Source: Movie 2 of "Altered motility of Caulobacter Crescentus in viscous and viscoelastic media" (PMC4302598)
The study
The authors film swarmer cells, each with a single rotating flagellum, from a wild-type strain and mutant strains without pili. They compare swimming in plain growth medium with swimming in medium made thicker with glycerol or with polymers (polyethylene glycol or oxide).

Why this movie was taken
It is one of four clips from the measurements of flagellar motor switching, covering two strains in two media. This one shows the Δpilin mutant (CB15 Δpilin, YB375), which makes no pili, in standard peptone yeast extract (PYE) medium with no added polymer. Cells were synchronized swarmers, less than 30 minutes old, in a sample about 10 µm thick. Imaging was with a 20x phase-contrast objective and a high-speed camera at 125 frames per second, for about 3 s. Cells appear as bright spots; there is no fluorescent marker. Single panel; no scale bar or clock is seen in the first and last frames.

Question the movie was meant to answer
How does a cell without pili move in plain medium, and does its direction of travel change, and if so when?

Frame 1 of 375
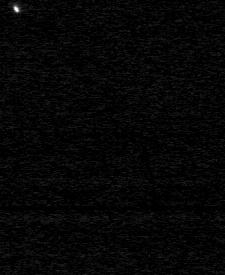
The system is a single Caulobacter crescentus swarmer cell, a curved rod roughly 1-2 µm long with one helical flagellum at one pole. From other work, a rotary motor in the envelope, driven by ion flow across the inner membrane, turns this right-handed filament while the body counter-rotates. Clockwise rotation pushes the cell forward, body leading; counterclockwise rotation pulls it backward, flagellum leading. Chemotaxis signalling sets how often the motor switches, so a switch should appear as a near reversal of the path. In other studies, the change from backward to forward swimming can also bend the flagellar base and swing the body onto a new heading, a "flick".

Wild-type swarmers carry pili at the same pole as the flagellum. This Δpilin cell lacks them, so its track in plain PYE reports flagellar propulsion without pilus drag or attachment, a baseline for comparison with piliated cells and thickened media.

Only one cell is distinguishable here, and its phase-contrast image is slightly elongated, consistent with a rod lying obliquely in the focal plane. The filament is not resolved, so the flagellated pole is unknown. One frame cannot show whether the cell is swimming, or which way its motor turns; displacement over coming frames must reveal both.

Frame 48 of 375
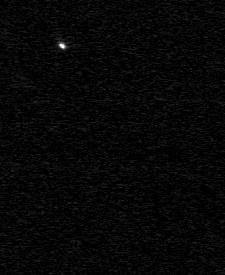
The cell is in a sustained swimming run, so its flagellar motor is probably turning in one direction throughout. Over about 0.38 s the body travels roughly eight times its own blurred image length along a nearly straight, gently bowed path, and every 8 ms step goes onward. Brownian motion would not carry a cell this far so steadily. Bulk flow could, but no second particle is available to test that, and a later reversal would argue against it.

No reversal or flick appears, so motor sense is still ambiguous: a body pushed by clockwise rotation and one pulled by counterclockwise rotation would trace similar runs.

The body's long axis stays roughly aligned with travel but rocks about it by some 12° (root mean square), regularly, at about 50 times per second. This probably reflects wobble as the body counter-rotates against the filament. At 125 frames per second a faster roll of about 75 per second could look the same, so the rate is provisional. Thrust is evidently sustained without pili, as expected for a flagellum-driven swimmer.

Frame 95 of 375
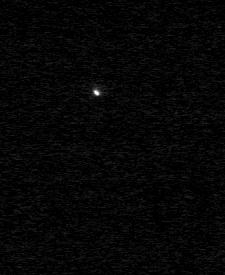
The cell swims throughout this interval as a single run, so its motor probably holds one rotation sense for these 0.38 s. The body again covers roughly eight of its blurred image lengths, and every 8 ms step points onward, with no pause or backtracking, so even a brief switch and return would hardly be hidden.

The path bends only a few degrees, far less than a typical flick. Rotational Brownian motion or drag from a nearby surface could produce such a bend. The long filament probably steadies the heading.

Speed rises and falls within the run, with a quicker middle and a slower last third, which may reflect changing thrust or some swimming out of the focal plane. The body stays in focus, so most travel is probably parallel to the chamber surfaces. Its long axis keeps rocking about the travel direction at about 50 per second, again consistent with wobble. Whether the flagellum pushes or pulls remains unknown.

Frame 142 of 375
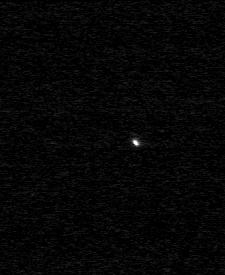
Within this interval the swarmer makes one sustained run, and its motor probably holds one rotation sense. The cell again covers about eight of its blurred image lengths in 0.38 s, slightly faster than before, so the earlier slight slowing was not the start of a lasting loss of thrust.

The run does change heading: the path first drifts a few degrees one way, then turns by roughly 20° the other way through the middle and settles. The cell neither pauses nor steps backward at any 8 ms frame, so this gradual turn looks unlike a reversal or an abrupt flick. Rotational Brownian motion could plausibly produce it, and the change of turning sense fits that better than a constant wall torque. In other work, *Caulobacter* swimming near glass also curves by hydrodynamic drag as its distance from the wall fluctuates, but the cell's height is not measured here.

The body axis tilts across the path and returns about 55 times per second while the cell keeps advancing. Such a regular swing supports wobble from counter-rotation, although a roll faster than half the frame rate could appear at this rate too.

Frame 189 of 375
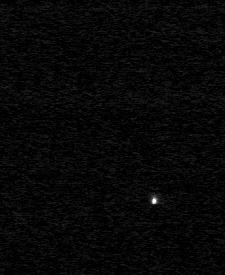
The swarmer keeps swimming while its whole body reorients, so the flagellum is still delivering thrust as the heading changes. Its path turns by about 40° in the opposite sense to the previous bend: it swings about 25-30° early, holds nearly straight, then turns another 10-15° before easing back slightly at the end. The body axis swings with the path and stays on the new line, so this is a real change of heading, unlike the fast back-and-forth rocking superimposed on it.

The cell covers about eight blurred image lengths in 0.38 s, and no 8 ms step goes backward. The motor therefore probably kept one rotation sense. A flick is unlikely, since it would follow a backward run and none is seen.

The early bend is quick for a cell steadied by a long filament, so hydrodynamic torque near a chamber wall may contribute. But this run has now bent both ways, which one steady wall torque would not produce. Rotational Brownian motion, or changes in distance from the glass, fits better; the cell's height remains unmeasured.

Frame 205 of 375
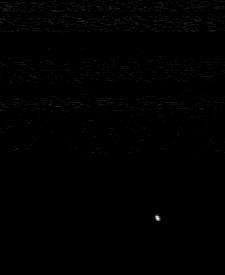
The swarmer goes on swimming a little more slowly, with its motor probably still turning in one sense. The cell advances about two and a half blurred image lengths in 0.13 s, roughly 15% below its average pace so far. Similar dips occurred earlier in this run and recovered, so this need not signal a failing motor. Every 8 ms step points the same way, and nothing resembles a flick.

The heading stays straight to within a few degrees, so the earlier turning has paused.

The body's long axis swings from one side of the path to the other within about 20 ms, as part of a regular rocking that is wider than early in the run and now slower, at about 42-45 per second instead of about 55. Swimming speed and rocking rate drop together, as expected if both follow the motor's rotation and the motor has slowed somewhat. That remains a guess, since the motor itself is not seen. The cell's smaller image at the end follows an abrupt change in background, so it is not evidence of defocus or shape change.

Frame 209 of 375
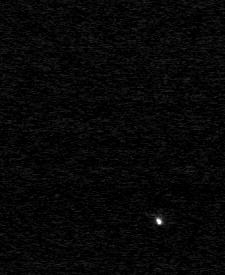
The swarmer continues the same run with its motor probably still turning in one sense. Over 0.032 s, followed at every 8 ms frame, the body advances about half its blurred image length, a quarter to a third slower than its average over the run, though so short a stretch measures speed poorly. Each step points the same way, and there is no pause or backtracking, so a reversal and return could hardly be hidden. Pushing and pulling remain indistinguishable.

The heading stays nearly straight, with no sign of the earlier turn resuming. The body axis lies close to the path, swings more upright for a single frame, then tilts back. One such swing could be image noise, but it fits the rocking seen throughout the run, now about 42 per second. Counter-rotation of a curved body, typically at tens of turns per second in other work, could cause it.

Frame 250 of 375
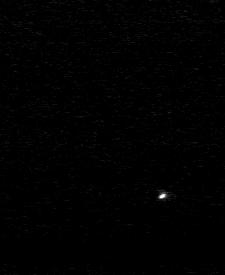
The cell reverses for the first time in this movie, so its flagellar motor has very probably switched rotation sense. It continues on its old heading until 1.74 s, turns back within a frame or two, and then backs along its own path, staying within about a tenth of a blurred image length of it for some 0.07 s. The body axis keeps the same mean tilt through the switch, so the same rod backs up rather than steering a U-turn or flicking. This also makes bulk flow an unlikely explanation for the earlier run.

Speed soon recovers to about its earlier average. The path then leaves the old line and curves steadily one way by about 60°, the body axis rotating with it. A flick is far quicker, so this is a curved run. A clean reversal is what a push-to-pull switch produces in *Caulobacter*, whereas pull-to-push brings a flick (PMC7568532). In other polarly flagellated swimmers, backward runs also tend to curve more near surfaces (PMC8478464). Together these make a push-to-pull switch the likelier reading, though the filament is not seen.

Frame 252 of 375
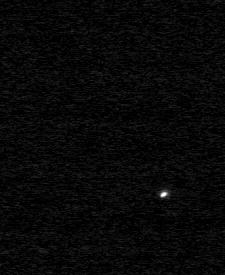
The swarmer is still swimming under flagellar thrust, and its motor probably turned in one sense throughout these 16 ms. The body advances about a quarter of its blurred image length, and both 8 ms steps point broadly the same way, so no second reversal occurs here. The pace is near, or slightly below, that of earlier runs, but so small a displacement cannot establish a real slowing. Nor is this stretch long enough to show whether the curved path after the reversal is continuing.

The body axis becomes more upright for one frame and then tilts back while the cell keeps advancing. A similar brief swing appeared before the reversal, so the body probably wobbles from counter-rotation after it too. The image background changes abruptly at the first step, which may exaggerate this swing. Whether the filament now pushes or pulls remains undetermined.

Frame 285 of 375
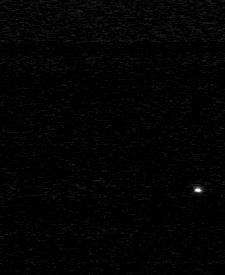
The swarmer stays in the run that followed its reversal, with its motor probably holding the new rotation sense while the cell swims along an arc. It advances four to five blurred image lengths in 0.26 s, some 15-20% slower than its average before the reversal. Every 8 ms step goes onward, so no second reversal occurs.

The heading turns by about 60°, always the same way and spread over about 0.2 s, then runs straight for the last 0.06 s. The mean body axis turns with the path and does not swing back, so this is reorientation rather than wobble. The fast rocking about that mean continues, but it is only about half as wide as just before the reversal. In other work, a *Caulobacter* body traces a helix when pushed and a straight line when pulled (PMC5677366), so the narrower rocking gives modest support to a push-to-pull switch.

The arc itself is not explained by pulling alone. Rotational Brownian motion may contribute, but hydrodynamic torque near the glass is a better candidate for persistent one-sided turning, and backward runs of polar swimmers tend to curve more near surfaces (PMC8478464). It remains a guess, because neither the cell's height nor its flagellated pole is visible.

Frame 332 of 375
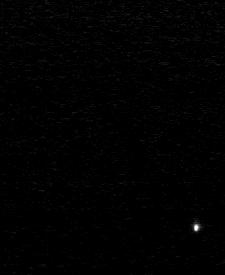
The swarmer changes course a second time: it reverses, backs up briefly, and then flicks onto a new heading, so its motor has very probably switched back. The cell advances until 2.37 s, then retreats along its own path for about 0.03 s, covering roughly half a blurred image length. During the end of that retreat the body axis swings by about 75° in some 30-40 ms. The cell then leaves at nearly a right angle both to its former heading and to the short retreat. This is far sharper than the earlier arcs, and the backward step argues against a mere pause with passive rotation.

In other work, a switch from pulling to pushing compresses the flexible hook and buckles it, turning the cell by about 90°, whereas the opposite switch makes the cell simply back up (PMC7568532). The first reversal retraced the path and this one breaks it after a short retreat, so the curved run was most likely the pulled one, lasting 0.62 s, and the cell now swims forward.

Progress returns to about full speed almost as soon as the new run begins, and the path runs nearly straight. The body's rocking becomes about twice as wide as during the arc, as wide as just before the first reversal. That fits a return to pushed swimming, whose path is helical in other work (PMC5677366).

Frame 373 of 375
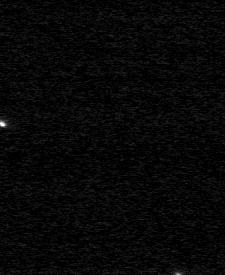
The swarmer holds the run that followed its flick until it reaches the edge of the field, so its motor probably keeps one rotation sense, most likely pushing. It covers about six blurred image lengths by 2.92 s at an even pace, near its earlier full speed, and its heading stays within roughly 10°. This straight path, unlike the arc before the flick, fits a return to forward swimming but cannot prove it.

The body axis leans across the path and returns about 50 times per second while the heading barely changes. A regular, wide swing with a steady heading supports wobble from body counter-rotation, although a roll faster than half the frame rate could appear at this rate.

A second body, probably another swarmer, enters from about 2.93 s on a different heading, while part of the first is still in view. Uniform bulk flow would not carry both cells this way.

Overall, without pili in plain PYE, this cell swam at least 1.74 s before reversing, 0.62 s before switching back with a flick, then at least 0.57 s onward. Pili are therefore not needed for propulsion or these direction changes.

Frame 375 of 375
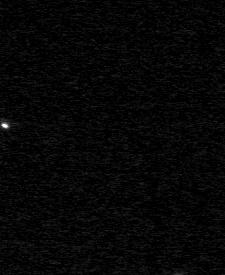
The tracked swarmer completes its exit without any visible change of course, so its last run ends only because the cell leaves view. Its remaining image at the edge fades almost entirely over these 16 ms. The final run therefore has only a minimum length, and its next motor switch is unrecorded.

The second cell is now moving into the field, probably as another flagellated swarmer of the same pilus-free strain. It advances roughly a third of its blurred image length, a pace compatible with the first cell's, although clipping at the edge makes its early position uncertain. Its travel lies roughly along its body axis, which briefly becomes steeper and then relaxes, as wobble or image noise could produce. Two steps cannot establish its motor sense or switching behaviour, so this cell adds support for active swimming without pili, but not for reversals.

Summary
A swarmer swims by turning one polar flagellum with a reversible motor. In other work, clockwise rotation pushes the body and counterclockwise rotation pulls it (PMC5677366). Here neither filament nor flagellated pole is resolved, so motor sense is inferred from the track.

The pilus-free cell swam without a backward step from 0 to 1.74 s, covering roughly eight blurred image lengths per 0.38 s and slowing by about a fifth near the end. Its heading wandered both ways, by about 20° around 0.9-1.1 s and by about 40° the other way over the next 0.38 s. At 1.74 s it reversed within a frame or two and backed along its path, very probably because the motor switched. It then swam a one-sided arc at similar or slightly lower speed.

At 2.37 s it reversed again, backed up for only about 0.03 s, and swung its body by about 75°. It left at almost a right angle, as expected for a pull-to-push switch with a flick. A straighter run carried it out of view at about 2.99 s, as another probable swarmer entered from a different edge from 2.93 s.

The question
The movie answers this for one cell. Without pili, it swims in sustained runs and changes direction sharply twice. The first change, a reversal at 1.74 s (frame 219), is clear because the path is retraced. The second, at 2.37 s (frames 297-303), is a short backing-up followed by a sharp turn. The order run, reversal, curved run, flick matches the forward-reverse-flick cycle known for *Caulobacter* (PMC7568532), so the curved run was most likely the pulled one; the flagellum itself is not seen. Gradual turns (frames 95-189 and 229-277) are separate from these events.

Only the 0.62 s middle run has both ends visible; the first and last are minimum lengths. One cell gives no switching rate, and this clip alone cannot show the effect of pili or polymer. In the study's wild-type clip in plain PYE, a piliated cell also retraces its path once and later backs up briefly before a sharp turn, so the pattern is not peculiar to the mutant.

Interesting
1. The cell curved one way after reversing, by about 120° in all over roughly 0.4 s, but swam nearly straight just before and after the second switch. Pulled swimming may couple more strongly to the glass, as in other polar swimmers (PMC8478464). Confidence is low to moderate, since the first run also bent, though in both senses. Tracking height in three dimensions, with a labelled flagellum, in shallow and deep chambers would test this.

2. The two direction changes differed: one retraced the path for some 0.07 s with the body axis unchanged, the other retreated for only about 0.03 s before the body swung aside. Hook buckling during only one switch direction could explain this, with a delay between the switch and the buckling. Confidence is moderate to high for a reversal then a flick, lower for the hook as cause, because no filament is seen. Fast imaging of a labelled filament, and hook mutants with altered stiffness, would test it.

3. The body axis rocked about the path at roughly 42-55 per second in all three runs, about twice as widely just before the reversal and after the flick as in the run between. During the first run, rocking rate and swimming speed fell together. This is probably wobble from counter-rotation and might report motor speed and pushing versus pulling. Cells moving in the thicker polymer medium rocked more slowly, mostly at about 10-18 per second, and non-swimming cells there showed no such fast peak. Confidence is moderate, given blur and a rate close to half the frame rate, so a true rate near 75 per second is not fully excluded. Higher magnification at several hundred frames per second, comparing curved cells with straight *creS* mutants, would settle the roll period.

